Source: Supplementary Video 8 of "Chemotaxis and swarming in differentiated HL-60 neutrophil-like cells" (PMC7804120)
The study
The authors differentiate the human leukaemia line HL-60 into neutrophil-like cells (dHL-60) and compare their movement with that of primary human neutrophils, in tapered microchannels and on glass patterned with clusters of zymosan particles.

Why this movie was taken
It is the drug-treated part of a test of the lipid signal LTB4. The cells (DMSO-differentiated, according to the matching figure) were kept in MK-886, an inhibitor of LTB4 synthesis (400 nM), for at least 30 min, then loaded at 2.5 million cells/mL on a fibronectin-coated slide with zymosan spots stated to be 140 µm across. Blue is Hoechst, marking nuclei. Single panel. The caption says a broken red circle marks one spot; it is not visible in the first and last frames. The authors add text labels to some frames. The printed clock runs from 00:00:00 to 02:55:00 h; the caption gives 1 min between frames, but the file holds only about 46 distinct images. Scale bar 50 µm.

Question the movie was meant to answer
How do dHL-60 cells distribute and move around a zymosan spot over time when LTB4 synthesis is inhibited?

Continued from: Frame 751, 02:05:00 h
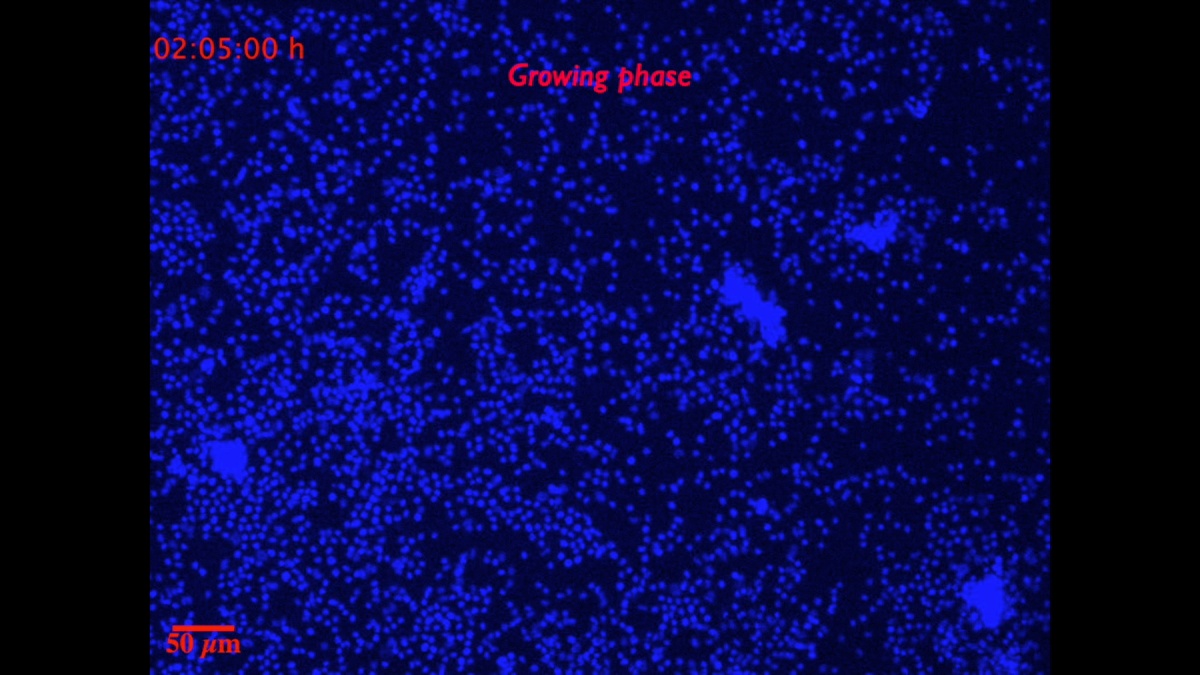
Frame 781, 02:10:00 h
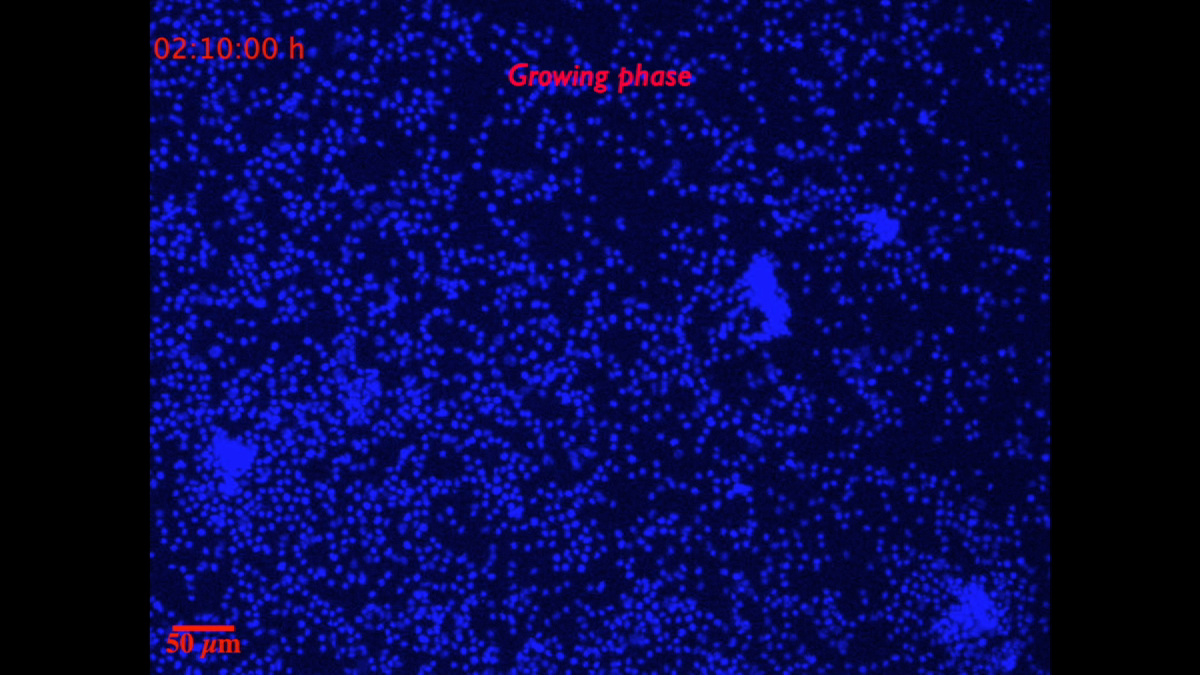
The dHL-60 cells now collect loosely around their dense clusters, so with FLAP blocked, gathering has not stopped but is not producing ever tighter swarms. At the zymosan spot, the rounded core opens into a ragged centre where single nuclei can be seen, within a crowd roughly 80 µm across. Cells may be spreading out of the pile, arriving from nearby, or both; nuclei alone cannot say which. The focus in the crowded region keeps its place but gains a short tail, reaching about 35 by 50 µm, with more nuclei packed below it. This suggests local recruitment has resumed, perhaps through residual LTB4 or another attractant.

The central aggregate turns more upright and shifts only about 15 µm, much slower than its last move, with no clear change in length. Separate nuclei and a small hook now line one flank, probably cells joining or peeling away. The group above it becomes more compact, while most cells remain dispersed.

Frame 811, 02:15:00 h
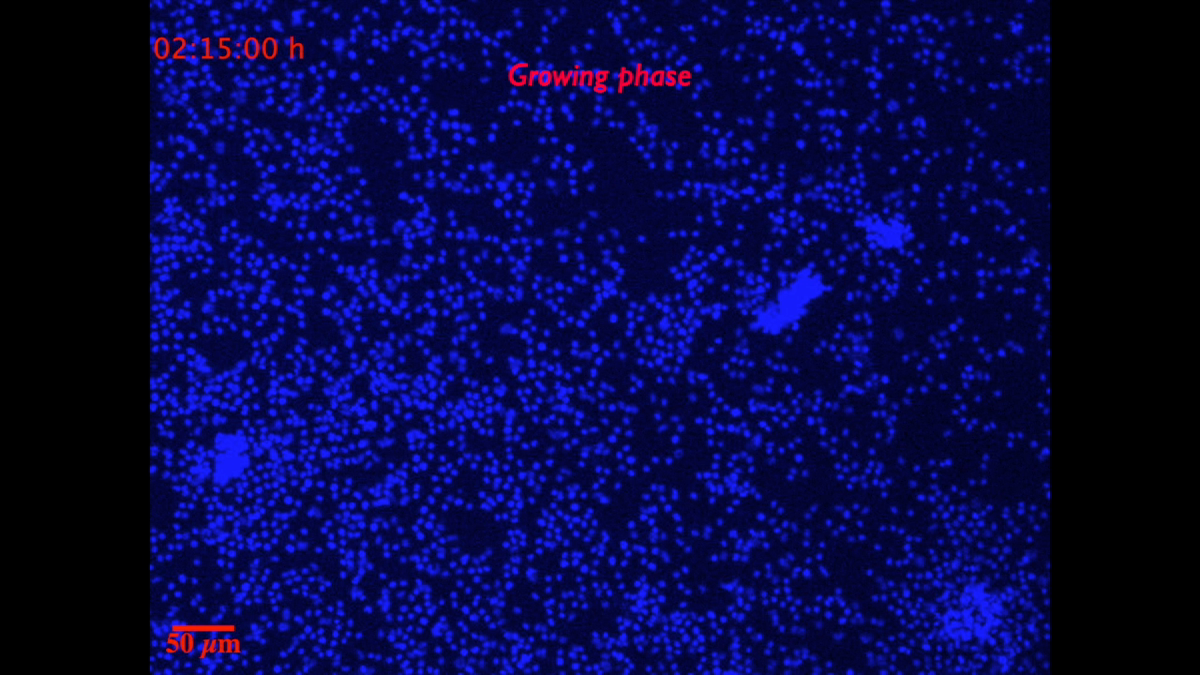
The dHL-60 cells now loosen around the zymosan spot instead of consolidating, so with FLAP blocked, its crowd has not matured into a compact swarm. Nuclei that were merged in its core at 02:10 are now mostly separate, yet the surrounding crowd persists. Cells are therefore probably spreading into a thinner layer or exchanging with neighbours rather than leaving altogether. The group above the central aggregate loosens similarly, and the last remnant of the second focus disperses.

The focus in the crowded region stays in place but loses its tail, becoming a core about 25 by 40 µm with a small clump beside it; this weakens my suggestion of resumed recruitment there. A loose group of separate nuclei, about 50 µm wide, appears in the thinner area beside the central aggregate, perhaps early gathering or chance crowding.

The central aggregate swings by roughly 60° and moves about 20 µm, keeping its length. Loose nuclei remain where its former flank lay, suggesting that some flanking cells were only weakly attached.

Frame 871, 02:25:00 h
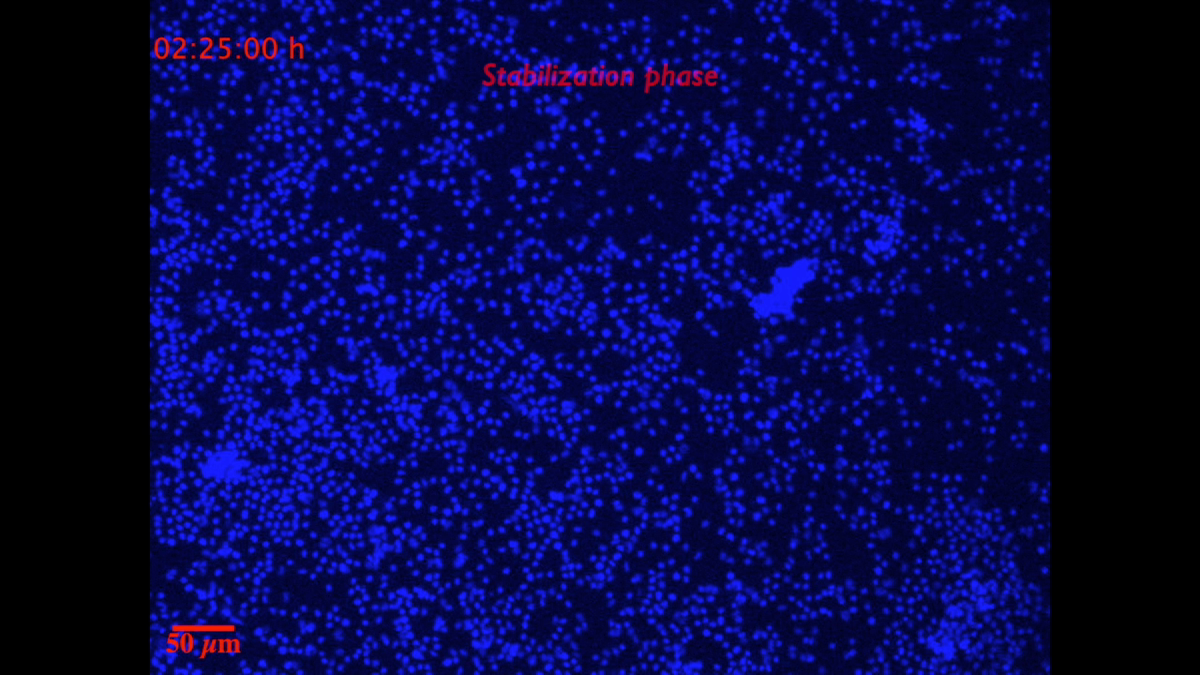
The dHL-60 cells now leave the zymosan spot on balance while exchanging places in the other clusters, so the "Stabilization phase" the authors now label begins with a net loss, not a locked swarm. Hoechst signal inside the circle falls by about a fifth in 10 min while that just outside rises slightly, so cells have probably moved out into the surrounding crowd rather than only unstacked. They briefly form two small clumps there, then only the lower one remains distinct within the wide, loose crowd. In mouse swarms, GRK2 desensitises LTB4 and CCL2 signalling, and this arrests clustered cells and keeps clusters stable; without it cells keep exploring or wander between clusters (PMC8648768). Here such an arrest is not evident; attractant made without new LTB4 may be too weak to produce it, or may simply fade.

The focus in the crowded region broadens by 02:20 to about 45 µm as loose nuclei join its edge, then contracts to roughly 35 by 25 µm by 02:25. The group above the central aggregate tightens, then opens into separate nuclei. A clump about 15–20 µm across tightens among the crowded cells, within about 30 µm of where the second focus broke up, so local gathering has not ceased. The loose group beside the central aggregate disperses, favouring chance crowding. The aggregate itself shifts only about 10 µm and shortens slightly.

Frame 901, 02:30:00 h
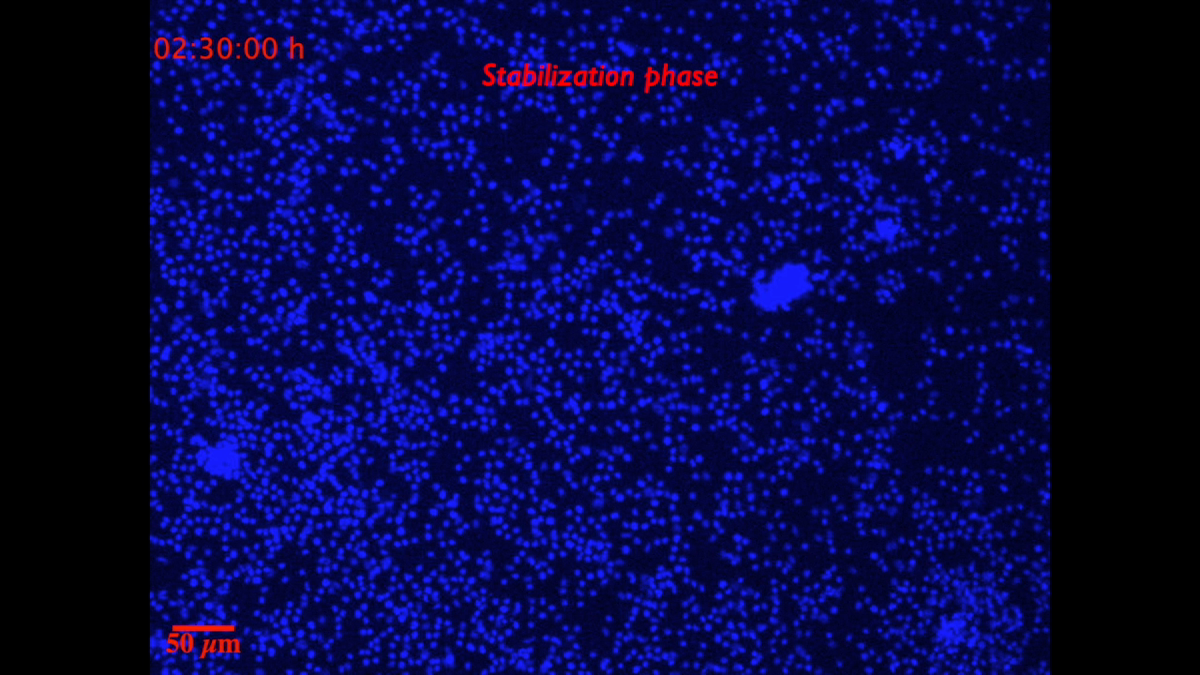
The dHL-60 cells now pull their established clusters into more compact shapes while the newest small one falls apart, so with FLAP blocked, stabilization seems to mean holding a few sites rather than freezing every contact. The focus in the crowded region stays within about 10 µm and rounds up from roughly 35 by 25 to 35 by 33 µm, with nuclei merging in its core. The group above the central aggregate condenses again into a core about 20 µm wide at the same place. Such repeated opening and closing in place suggests a fixed source, perhaps unseen zymosan.

The central aggregate shortens from about 70 to 55 µm and loses its waist, probably as adherent cells draw together, though a change in tilt could contribute. At the zymosan spot, one small clump persists within a loose crowd, without clear growth. The clump that had tightened among the crowded cells disperses, so it was probably only a transient contact. Most cells remain scattered.

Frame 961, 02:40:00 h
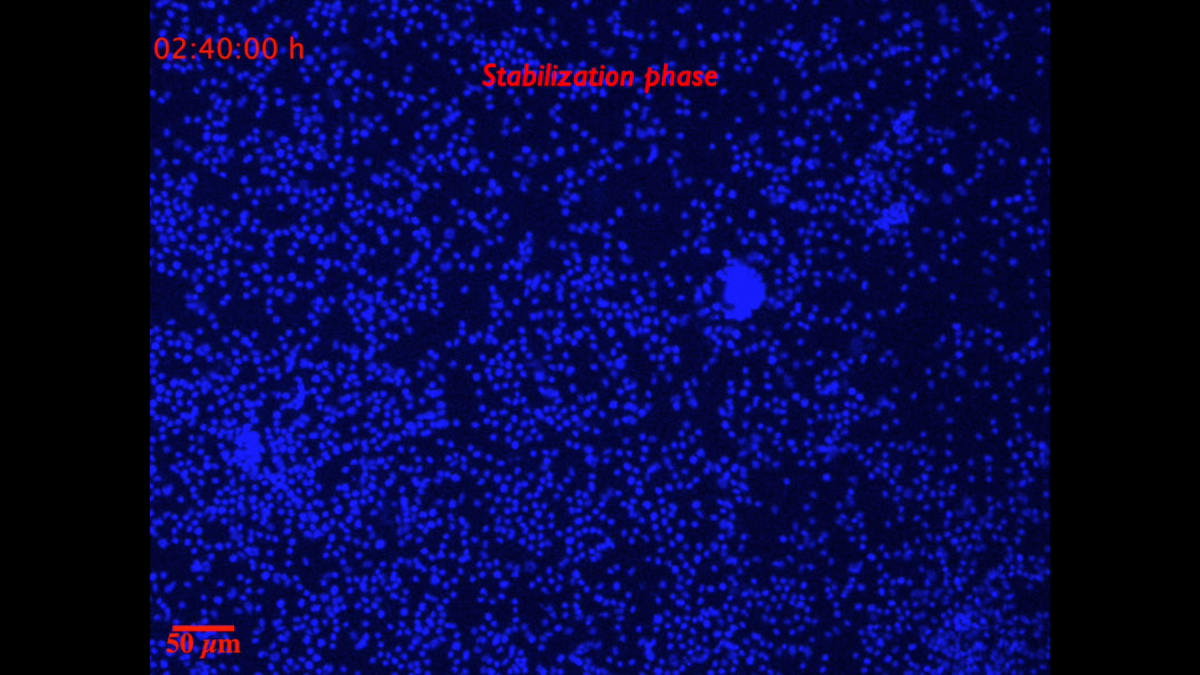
The dHL-60 cells now loosen their established clusters without abandoning them, so with FLAP blocked, "stabilization" preserves loose crowds better than tight cores. The focus in the crowded region moves about 25 µm toward the densest neighbouring cells, mostly by 02:35, then breaks into a narrow core of separately visible nuclei trailing into that crowd. Cells have probably left one side while others joined the opposite one; this shift weakens my idea that a fixed source holds that focus. At the zymosan spot, the last distinct clump softens by 02:40 while its wide crowd persists, consistent with cells spreading or exchanging under weak attraction.

The central aggregate broadens slightly by 02:35, then jumps about 30 µm and turns upright within 5 min, with no clear growth. Because it and the focus move in opposite directions, stage drift is unlikely; uneven traction by adherent cells or fluid flow remains possible. Loose nuclei now surround it, perhaps joining or shedding. The group above it also opens up.

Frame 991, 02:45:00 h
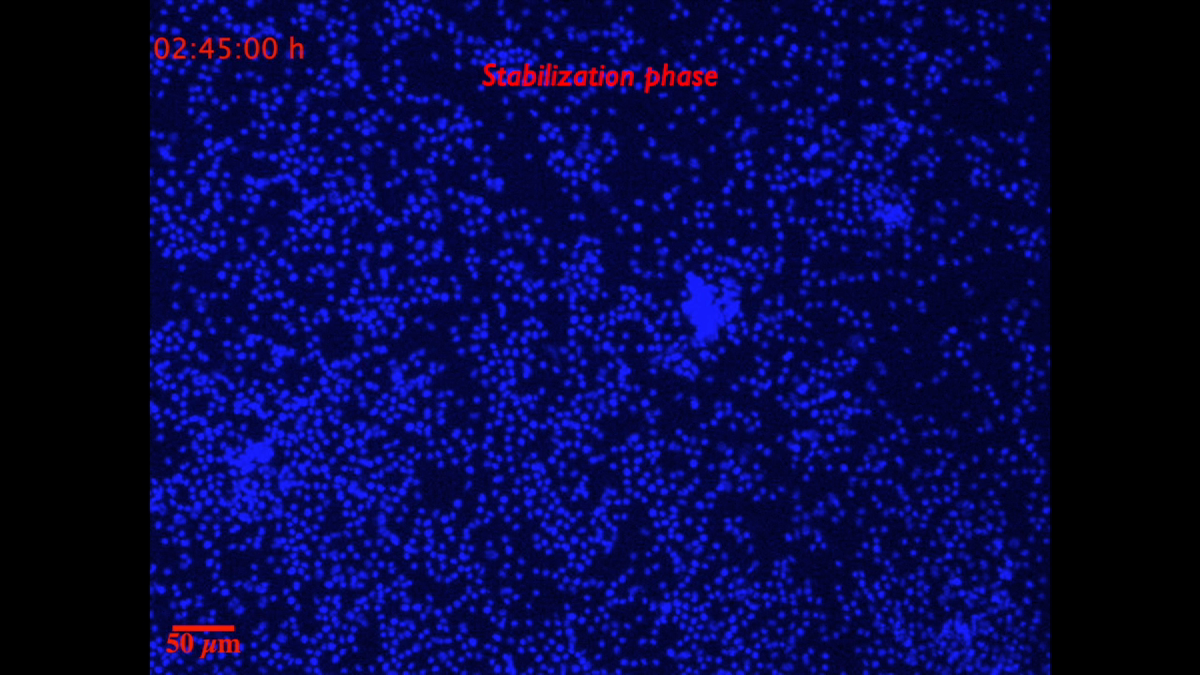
The dHL-60 cells now partly open the central aggregate while the focus in the crowded region keeps shrinking, so with FLAP blocked, clusters keep remodelling during "stabilization". The aggregate moves about 30 µm toward the more populated side and lengthens from roughly 48 to 55 µm. Its trailing flank, smooth and solid at 02:40, is now a looser lobe of separately visible nuclei. Cells there have probably lost contact with the packed body as it was pulled forward, though arriving cells or a tilt exposing its edge would look similar. More nuclei crowd its lower side, perhaps neighbours drawn in or simply cells it has moved up against.

The crowded-region focus stays within 10 µm but loses about a tenth of its merged area: a core only about 20 µm wide remains merged, with a ragged tail on one side. Its cells have probably turned their contacts in a new direction while others came loose, so the loosening seen at 02:40 continues rather than reverses. At the zymosan spot, a small clump stands out slightly within the same wide crowd, without clear growth. Most cells remain dispersed.

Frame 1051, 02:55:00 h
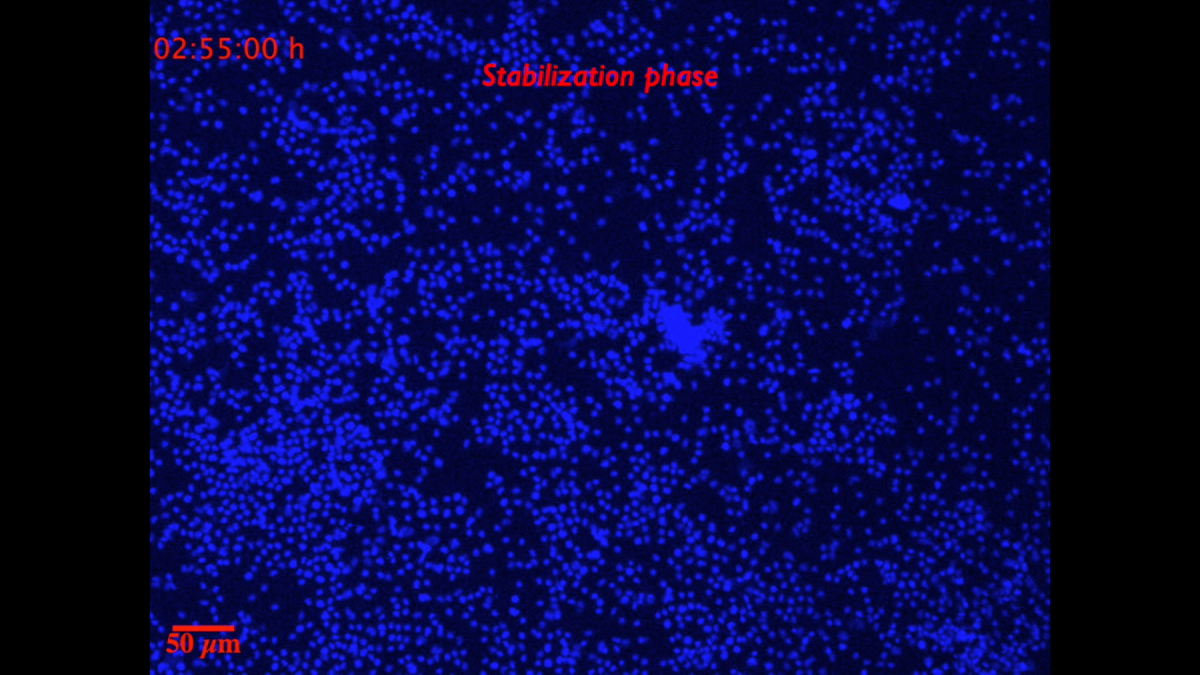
The dHL-60 cells now disband the compact focus in the crowded region, so with FLAP blocked, even a cluster that lasted almost an hour was not a locked swarm. Its small core and tail spread into two linked clumps about 70 µm long by 02:50, then open into mostly separate nuclei by 02:55. A dense crowd over 150 µm wide remains, so the cells have probably broken contacts and spread locally rather than fled.

The central aggregate's body moves about 30 µm by 02:50, leaving its loose lobe almost in place as a separate clump. This supports my guess that contacts there were being pulled apart. By 02:55 the two are joined again in a V, probably by renewed cell adhesion. The group above condenses into a core about 15 µm wide, while the zymosan spot keeps a loose crowd without clear growth. Gathering persists to the end, local and reversible; how much LTB4 would add needs the untreated control.

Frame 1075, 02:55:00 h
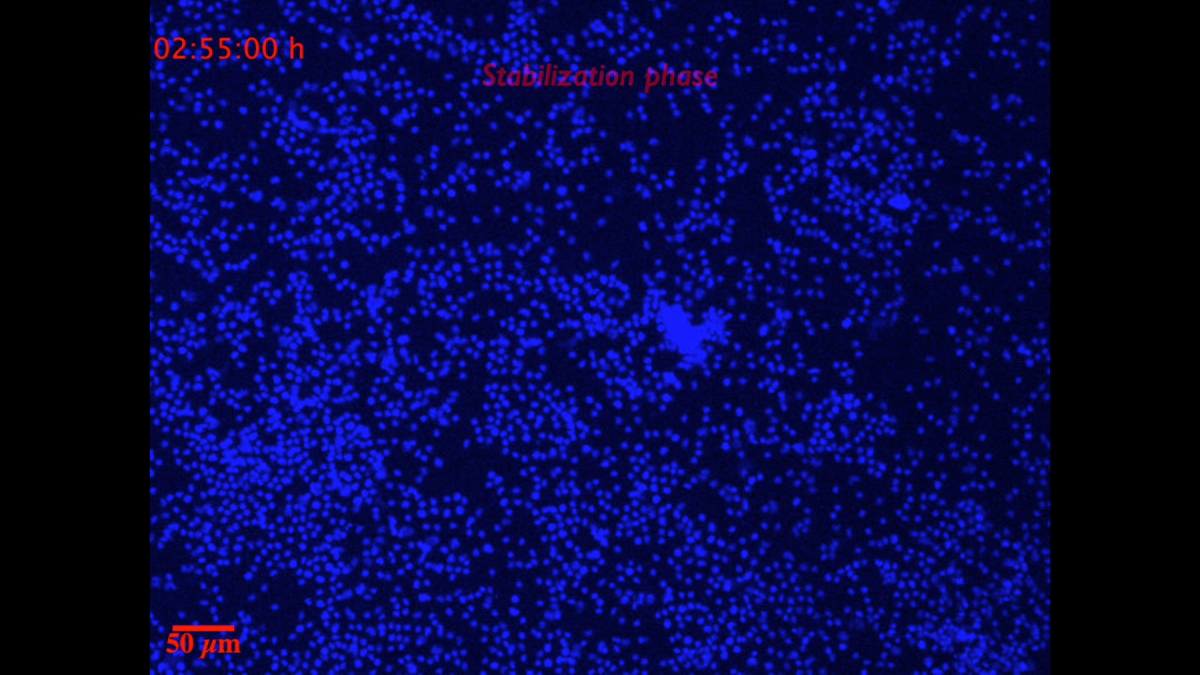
The dHL-60 cells show no change here, because the clock stays at 02:55:00 and the same image is held while the authors' label fades. Every Hoechst-marked nucleus and the V-shaped central aggregate keep their places, so this stillness is not evidence that the cells have stopped moving or that the clusters have stabilized. The last real observation remains the one already described: with FLAP blocked by MK-886, most cells are dispersed, with loose crowds and a few compact clusters among them.

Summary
Neutrophil-like cells that meet zymosan normally make LTB4 through 5-lipoxygenase and its partner FLAP. LTB4 draws in neighbours, which release more. MK-886 blocks FLAP and should weaken this relay, leaving direct contact, adhesion and other attractants. Here the Hoechst-marked dHL-60 nuclei start faint and scattered, then brighten and multiply over about 25–30 min, probably through settling and dye uptake, before their number levels off. The circled zymosan spot is no denser than its surroundings until about 00:30. A small clump appears at 00:35 and becomes a dense core by 01:05. This core is repeatedly reshaped, and the spot stands out most at 01:45–01:50. It opens into a loose crowd from 02:10, and the spot loses about a fifth of its Hoechst signal between 02:15 and 02:25. Away from the spot, one focus forms at 01:05, enlarges by 01:30 and breaks up around 01:50. Another appears at 01:55–02:00, changes shape repeatedly, and disbands by 02:55. An aggregate present from the start moves, turns and changes shape throughout. Most cells remain dispersed, so gathering is local, delayed and reversible.

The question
The movie answers this partly. With LTB4 synthesis inhibited, dHL-60 cells still gather at the zymosan spot, but late: it is sparse to 00:30, clumped at 00:35, dense at 01:05–02:05, and a loose crowd by 02:30 and 02:55. Most cells stay scattered, and clusters elsewhere form and dissolve. Single cells cannot be followed across 5-min steps, but almost no nuclei keep their places from one image to the next, even in the labelled stabilization phase, so cells probably keep moving.

The paper's untreated movie with one spot in the same corner (Video 6) offers a comparison. There the spot exceeds its surroundings by about 00:20, reaches about 4.5 times their signal near 01:45 and is still over 3 times at 02:55. Here it exceeds them only at 00:35, peaks near 3.4 times and ends near 1.8 times. The cells given BLT receptor blockers (Video 7) peak near 2.2 times. That fits LTB4 speeding, enlarging and holding the swarm, but it is one spot per condition, each at the field edge, and whether LTB4 synthesis was fully blocked is unknown. Sizes follow the scale bar, by which the circle is about 105 µm, not 140, so distances and speeds may be underestimated.

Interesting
First, compact foci dissolve while a local crowd remains (01:45–01:50 and 02:50–02:55). Cells may lose adhesion, spread from a pile into one layer, or never arrest; in mouse swarms GRK2-dependent desensitisation arrests cells and keeps clusters stable (PMC8648768). I am confident of the loosening, not its cause. Faster confocal stacks with membrane-labelled cells, plus integrin or GRK2 blockade, would separate these.

Second, the central aggregate moves as a unit, by about 50 µm between 02:00 and 02:05, while other clusters shift much less. Its cells may tow it, or fluid may push it. I am confident of the motion and unsure of its force. Beads reporting flow, traction imaging and actin inhibition would test this.

Third, the zymosan spot's core peaks and then loosens, whereas the untreated core in Video 6 lasts to the end. Without new LTB4, cells may lack the signal that keeps others arriving. Alternatively, they may have engulfed or dispersed the particles, removing the source, though untreated cells should do that too. Both are guesses, since zymosan is invisible here. Adding LTB4 back should restore the core in the first case; fluorescent, pH-sensitive zymosan would show uptake in the second.

